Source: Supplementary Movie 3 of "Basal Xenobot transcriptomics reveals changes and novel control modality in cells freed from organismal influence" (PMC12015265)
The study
The authors make basal Xenobots, self-moving constructs that form from ectodermal explants of wild-type Xenopus laevis embryos, compare their gene expression with that of age-matched embryos, and test how they behave under acoustic vibration.

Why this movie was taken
It is an embryo control for the vibration test. One wild-type stage 35 embryo is in a 60 mm dish with a layer of 1% agarose and 14 ml of medium (0.75X MMR), on top of a speaker. It was treated with 0.05% tricaine, which blocks muscle-based movement but leaves cilia-based movement. There is no fluorescent marker; it is filmed through a dissection microscope in a single view. Time-lapse at one frame every 2 s, played at 30 frames per second, so 1 s of movie is 1 min: 10 min before, 10 min during and 10 min after a 300 Hz sine-wave vibration. About half of the file's frames are repeats. No clock, stimulus mark or scale bar is seen in the first and last frames.

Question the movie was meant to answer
How does the embryo move before, during and after the vibration, and does its motion differ between these intervals?

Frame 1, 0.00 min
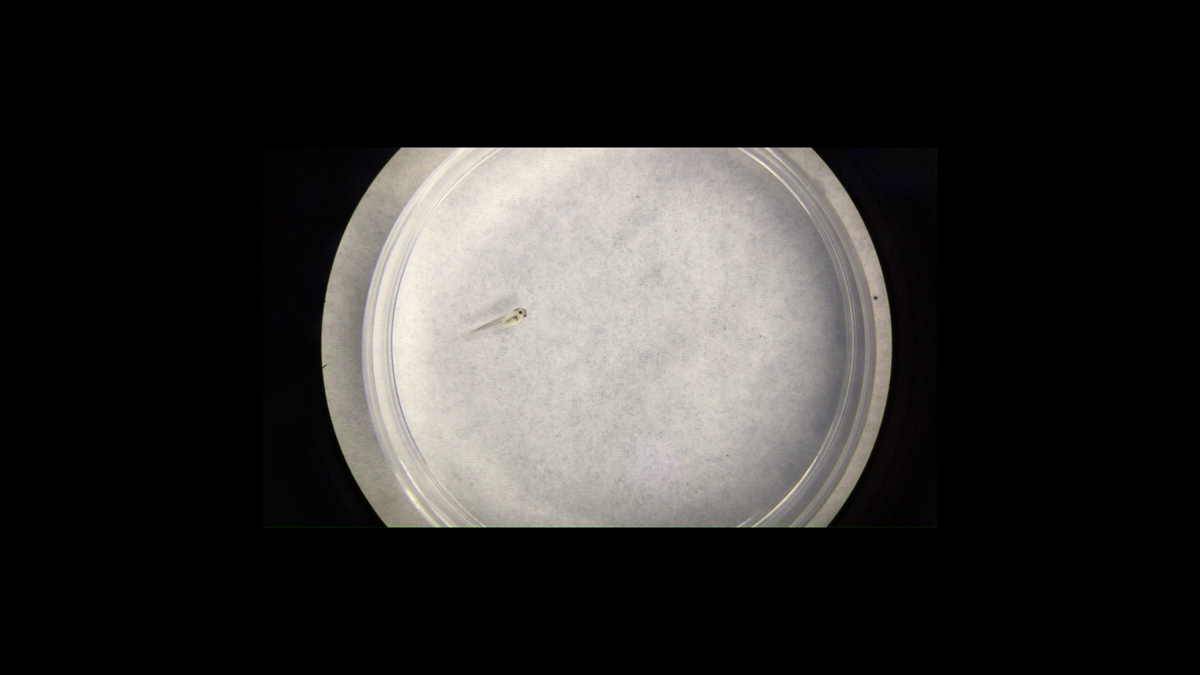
The embryo is a swimmer with its muscles switched off, so its main remaining engine should be the ciliated skin. At this stage a *Xenopus* embryo normally swims by alternating contractions of the muscle blocks along its trunk and tail, driven by spinal circuits. Tricaine blocks voltage-gated sodium channels, which silences that nerve and muscle activity. Cilia, powered by dynein, do not need action potentials. In other work, multiciliated cells scattered through the epidermis beat in a coordinated direction, sweeping fluid roughly from head to tail; in an embryo resting on agarose, that flow can push the body slowly head-first.

The vibration test therefore asks whether a 300 Hz stimulus changes this cilia-based gliding when the usual neuromuscular response is unavailable. A change could come from cells sensing vibration and altering ciliary beat, or simply from physical shaking and fluid streaming.

Now, before the vibration, the embryo lies on its side, away from the dish wall, with its tail straight rather than bent in a swimming stroke, as expected under tricaine. The pigmented eye, pale yolk-rich belly and long finned tail show an intact larval body plan; the dark spot beneath the snout is probably the cement gland. Individual cilia are too small to see here, and one frame cannot show whether the embryo is already gliding.

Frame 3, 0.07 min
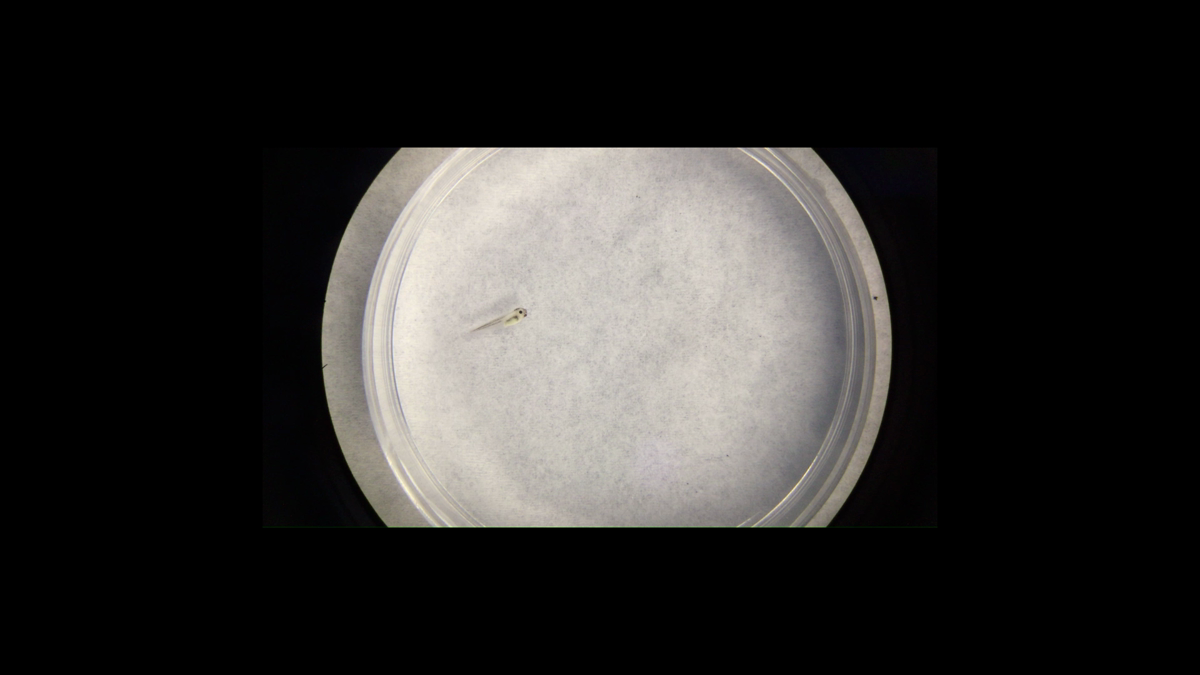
The embryo stays where it is over these roughly 4 seconds: its eye, belly and tail tip keep the same place relative to the dish, and the tail remains straight. No swimming stroke or twitch appears between the two frames, as expected if tricaine is holding the trunk and tail muscles silent, although such a short sample cannot prove a complete block.

The skin cilia may still be beating without carrying the body forward. In other work, epidermal cilia drive fluid continuously over the embryo, but moving a heavy, yolk-rich body also means overcoming drag and contact with the agarose. Scaled against the 60 mm dish, any glide here is probably less than about 0.1 mm, too small to resolve. Slow gliding and true rest therefore remain possible, and the longer pre-vibration record is needed to separate them.

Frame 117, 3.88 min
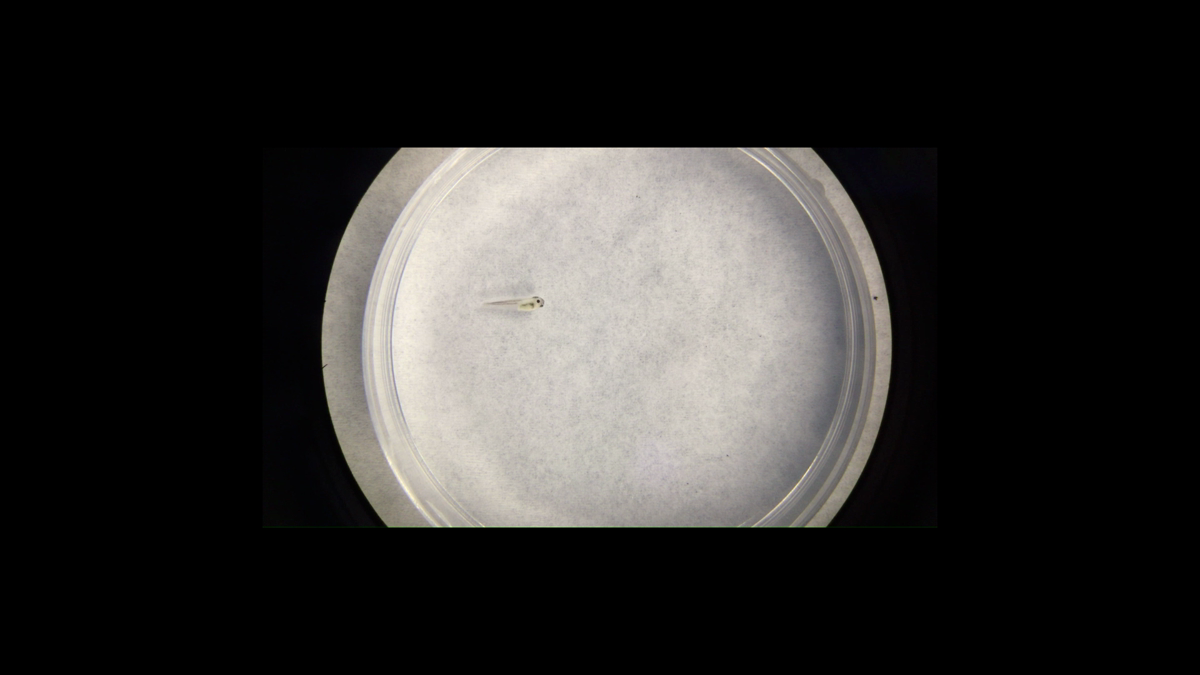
The embryo is gliding slowly without swimming, which settles the earlier uncertainty about gliding versus rest. Over about 3.8 minutes its head advances roughly 2 to 3 mm, near 10 µm/s, too slow to resolve in the earlier 4-second sample. The tail stays straight throughout. This gradual progress, with no visible jumps or bends, fits continuously beating skin cilia better than bouts of muscle contraction.

The body also drifts toward its back, and the tail swings dorsally further than the head, rotating the heading about 20° toward the belly side. In other work, epidermal cilia sweep fluid tailward and ventrally, so the reaction would push an embryo lying on its side forward and dorsally, as seen here. The turn probably reflects thrust unbalanced against drag from the heavy belly and long tail. Drifting medium could contribute, since the flow is not visible. With vibration not due until 10 minutes, this is baseline motion: the test begins from a moving embryo.

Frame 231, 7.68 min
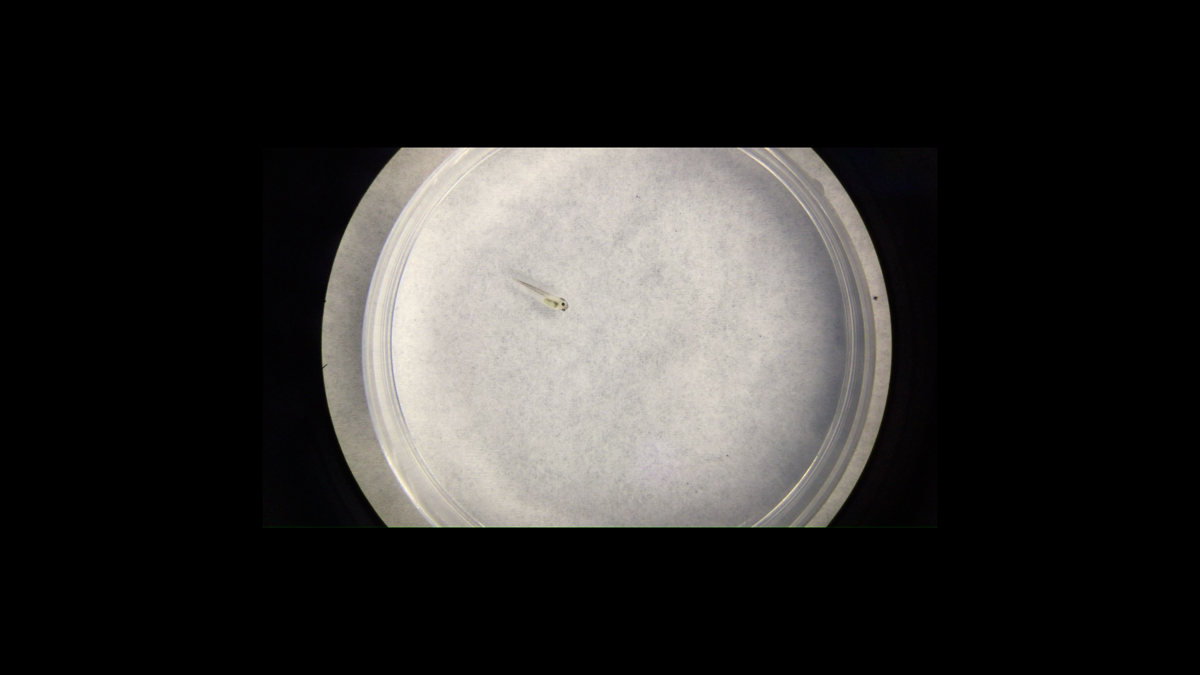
The embryo keeps gliding and slowly speeds up, while its turn toward the belly side quickens. Its head advances about 2.9 mm in 3.8 minutes, near 12.6 µm/s on average against 10 before, and its heading rotates about 31° against 19°. Progress is gradual, with no visible stops, jumps or tail bends, as expected of continuous ciliary thrust with muscle silenced. The gain in both rates could reflect rising ciliary output, such as warming or recovery from handling, or falling drag.

The tail again slips dorsally more than the head, so the body pivots around its front end while moving forward. The repeated bias in the same direction probably reflects a built-in imbalance between ciliary thrust over the flank and drag or agarose contact at the heavy, yolk-rich front. The head's path also begins to bend ventrally with the body axis, which fits self-propulsion better than a fixed current, though local flow cannot be excluded.

The pre-vibration baseline is therefore a curved glide that is itself slowly quickening, so neither continued turning nor a gentle rise in speed during vibration would by itself be a response.

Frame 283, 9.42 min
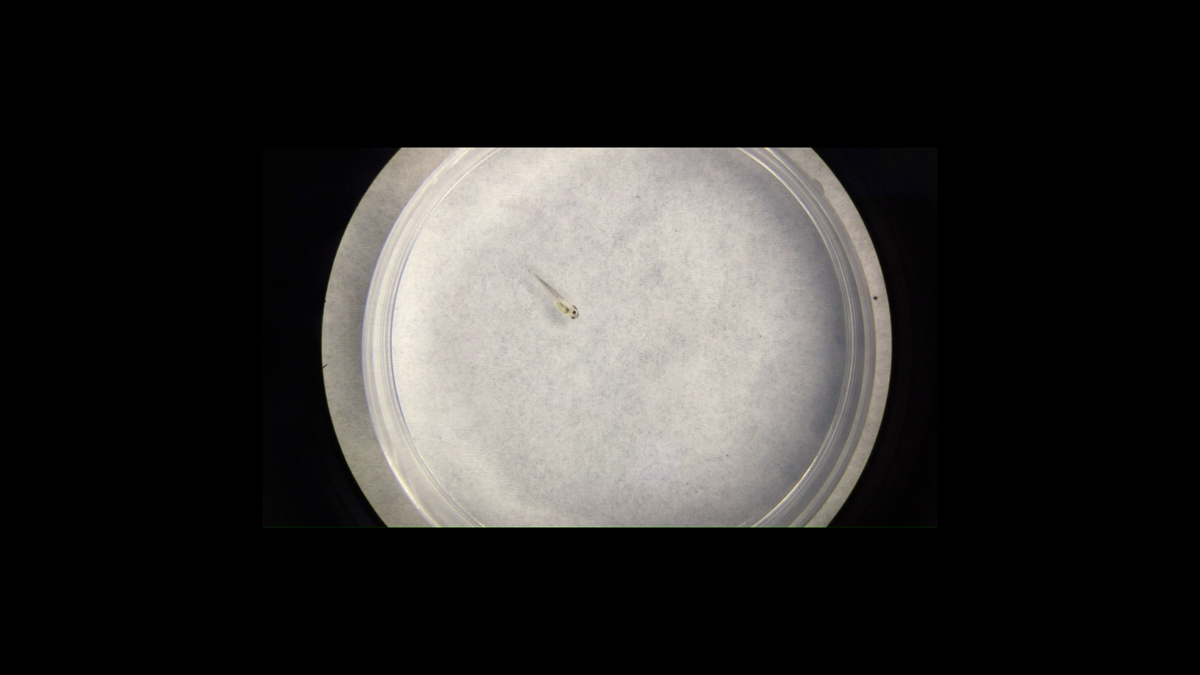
The embryo ends its pre-vibration period still gliding, so the cilia presumed to drive it have kept working for over nine minutes with the muscles quiet. Its head advances about 1.5 mm in 1.7 minutes, roughly 15 µm/s. This continues a small but steady acceleration that has run since the start, about 0.8 µm/s per minute. The tail remains straight, and no twitch or sudden jump accompanies the progress.

The heading rotates another 16° toward the belly, about 9° per minute, so the turn has also quickened slightly. The head now travels almost along the body's own axis while the tail slips dorsally, strengthening the case for self-propulsion over passive drift.

A shadow now stands clear of the belly, but one stood just as clear of the back at the start. The body has turned relative to the lamps, so the shadow does not show that the embryo has risen off the agarose. How much agarose contact helps to turn it, against uneven ciliary thrust and fluid drag, stays open.

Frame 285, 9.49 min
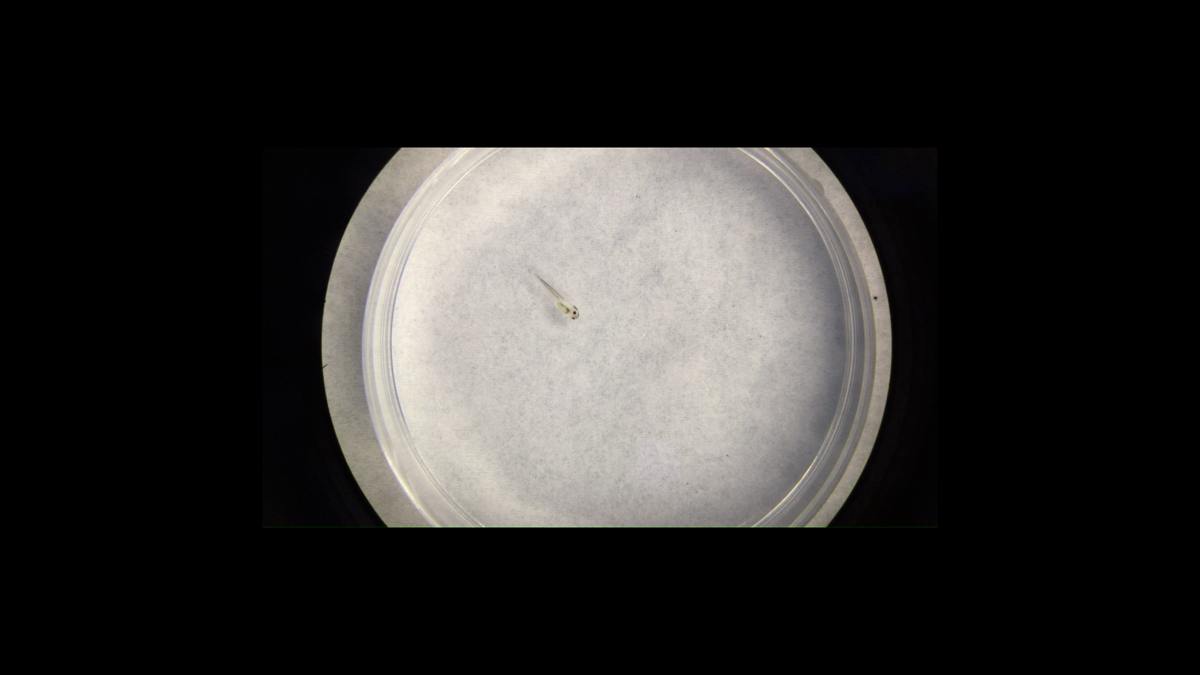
The embryo shows no clear change over these 4 seconds. At its recent pace of about 16 µm/s, ciliary gliding would carry it only about 0.06 mm, roughly one-hundredth of its body length, and its heading would turn by about half a degree. Any apparent shift of the head and tail is at the limit of what can be measured, so it fits continued gliding but cannot demonstrate it.

The interval does argue against a sudden event: the tail stays straight, and the body neither jumps nor changes heading abruptly. Muscle contraction could displace an embryo visibly within a second, so its absence agrees with the tricaine block, although a brief twitch between samples could be missed. By the movie's timing, the vibration should still be about half a minute away, making this quiet stretch part of the baseline rather than evidence that the embryo ignores the stimulus.

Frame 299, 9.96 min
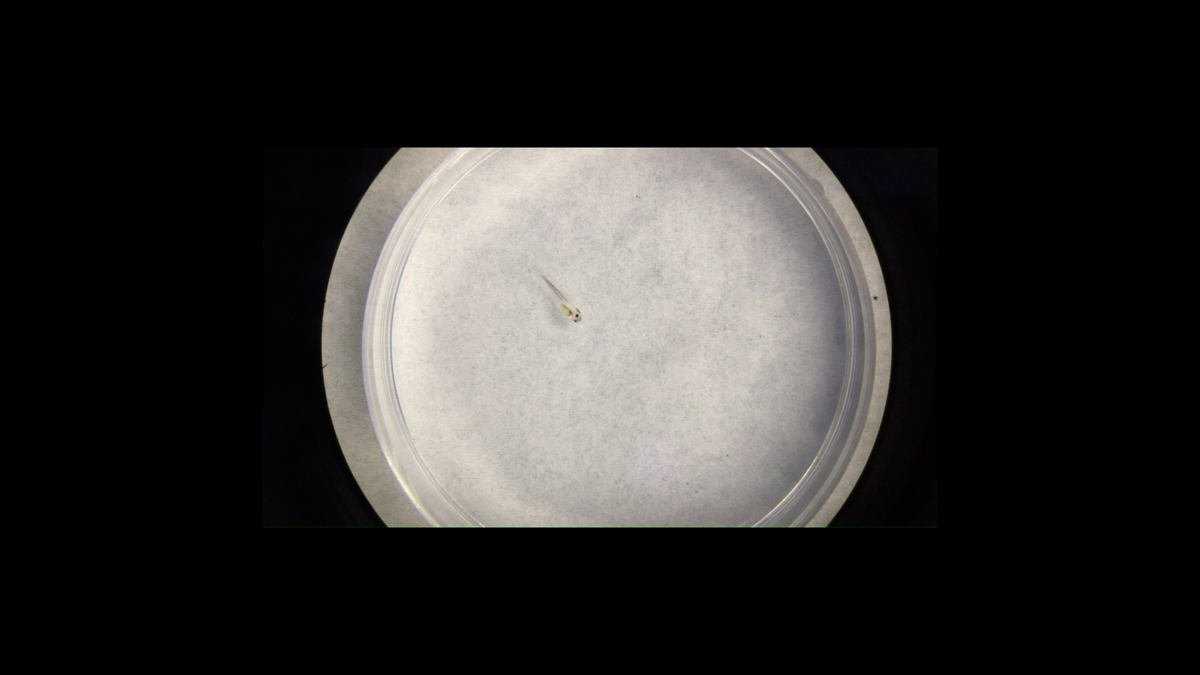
The embryo finishes its baseline without a break in its curved glide, consistent with skin cilia still beating steadily while the muscles stay silent. In about 28 seconds its head advances roughly 0.4 mm, near 16 µm/s, and its heading turns about 4–5° toward the belly, a rate of 9–10° per minute. Both continue the slow rise of the previous minutes, so the apparent stillness of the last 4-second sample was just slow motion below the measurement limit.

The shift builds gradually, with no twitch, jump or tail bend. The tail again slips dorsally as the head moves forward, so the body still turns about its front end, probably because ciliary thrust and drag remain unbalanced along its length.

Vibration is due within seconds by the movie's timing. The reference for comparison is therefore about 16 µm/s and 9–10° per minute, with speed creeping up by less than 1 µm/s each minute; a response would have to depart clearly from this speed, this turn and this slow trend.

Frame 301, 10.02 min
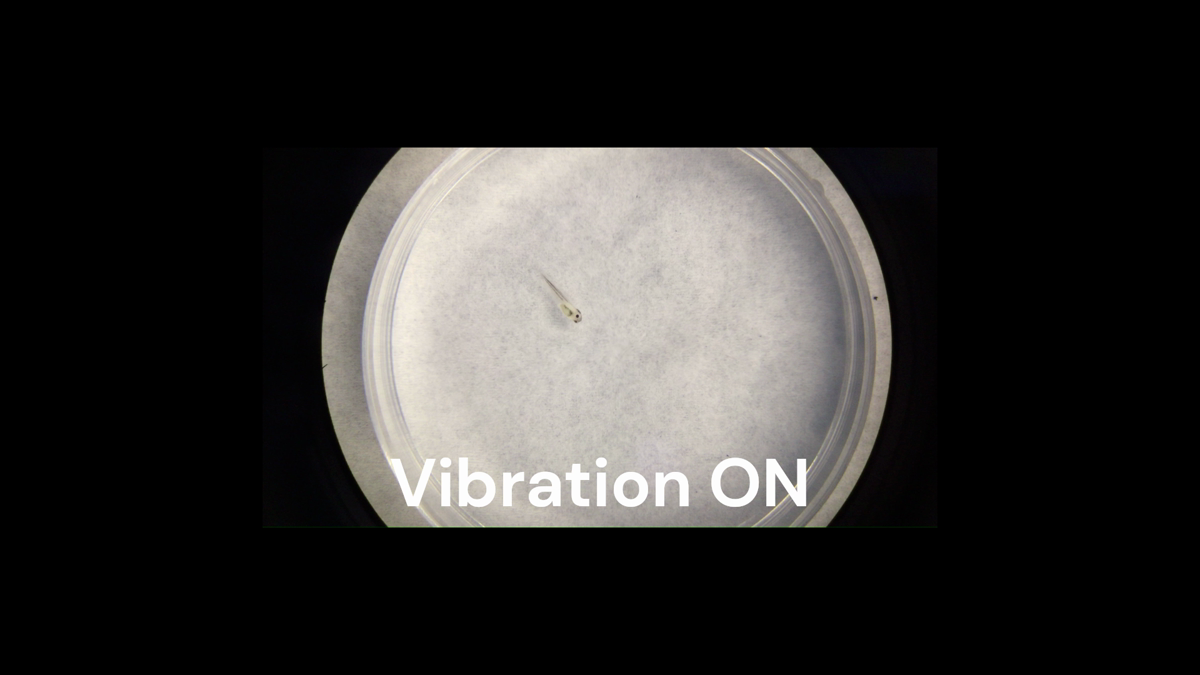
The embryo meets the onset of the 300 Hz stimulus without any visible startle. The "Vibration ON" caption comes up within these 4 seconds, and the dish rim blurs slightly at the same moment, a physical sign that the dish is now shaking. The head, belly and tail tip keep their places within measurement error, the tail stays straight, and the heading does not jump. An unblocked embryo might answer a sudden vibration with a fast trunk bend driven by sensory and spinal circuits, so the stillness agrees with tricaine holding that pathway silent, though it does not prove that the embryo senses nothing.

The stimulus also does not throw the body or sweep it away in streaming medium, at least at first. A change in ciliary beat cannot yet be judged: at the baseline 16 µm/s the embryo would move only about 0.06 mm, so even a complete stop would look the same here. The coming minutes must show whether speed or turning departs from baseline.

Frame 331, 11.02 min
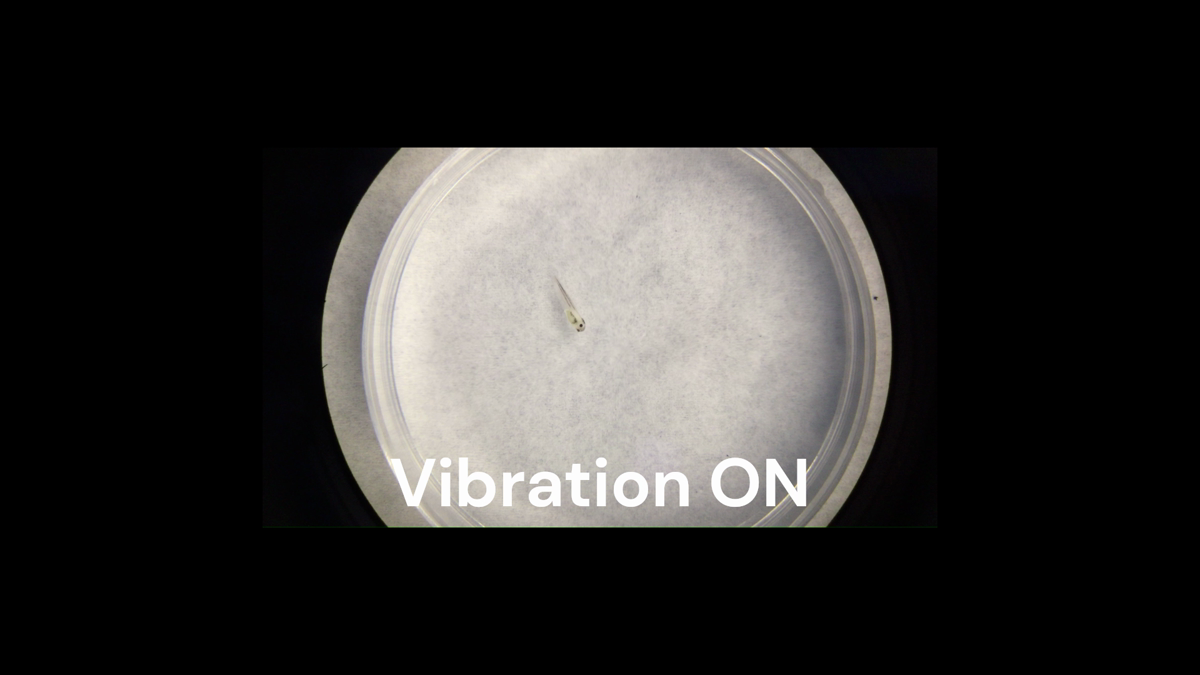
The embryo glides faster and turns faster within the first minute of vibration, so its motion departs from the slow trend of the baseline just as the 300 Hz stimulus begins. The head advances about 1.2 mm, near 20 µm/s, climbing from about 18 to 22 µm/s within the minute. The baseline had gained less than 1 µm/s per minute. The heading turns about 12–13° toward the belly, against 9–10° per minute just before, with the tail again slipping dorsally.

The change builds smoothly, with no pause, burst or delayed startle, and the tail stays straight, so muscle is probably still blocked. Speed and turn rise together, so the path keeps about the same curvature, as expected if ciliary thrust grew while its imbalance stayed. In other work, mechanical stimulation makes airway epithelium release ATP, which raises ciliary beat (PMC5532211); whether frog skin does this here is a guess. Vibration-driven streaming, or shaking that lowers drag against the agarose, would also begin at onset and cannot be excluded. One onset may also coincide with spontaneous change.

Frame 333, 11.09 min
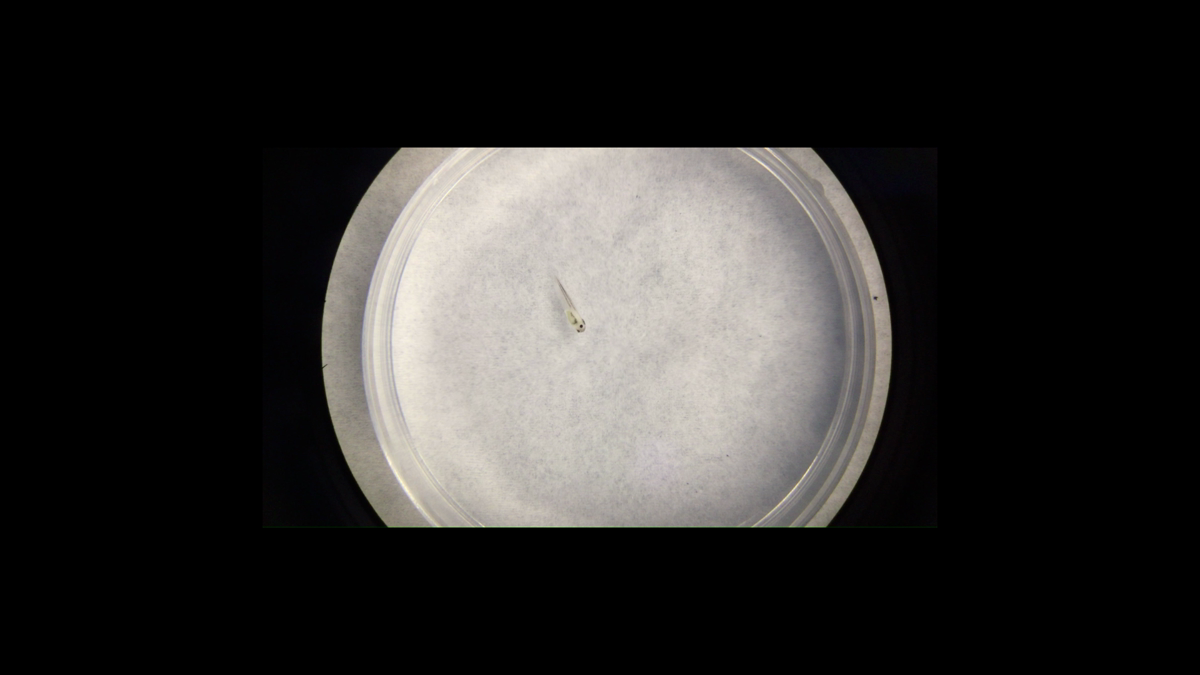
The embryo shows no measurable change over these 4 seconds: its head and belly hold their places, its tail stays straight, and any shift of the tail tip is near the measurement limit. At about 20–22 µm/s, its glide would advance it only about 0.08 mm, so this sample cannot reveal a modest change in ciliary thrust.

The "Vibration ON" caption disappears here, after about a minute, but the dish rim keeps the blur it gained at onset, so the dish is still shaking and the embryo is still being stimulated. The label's end is therefore not an event for the animal, and the lack of a twitch or sudden displacement says nothing about switching off. The test still rests on whether the faster glide and turn of the past minute hold, grow or fade while the vibration goes on.

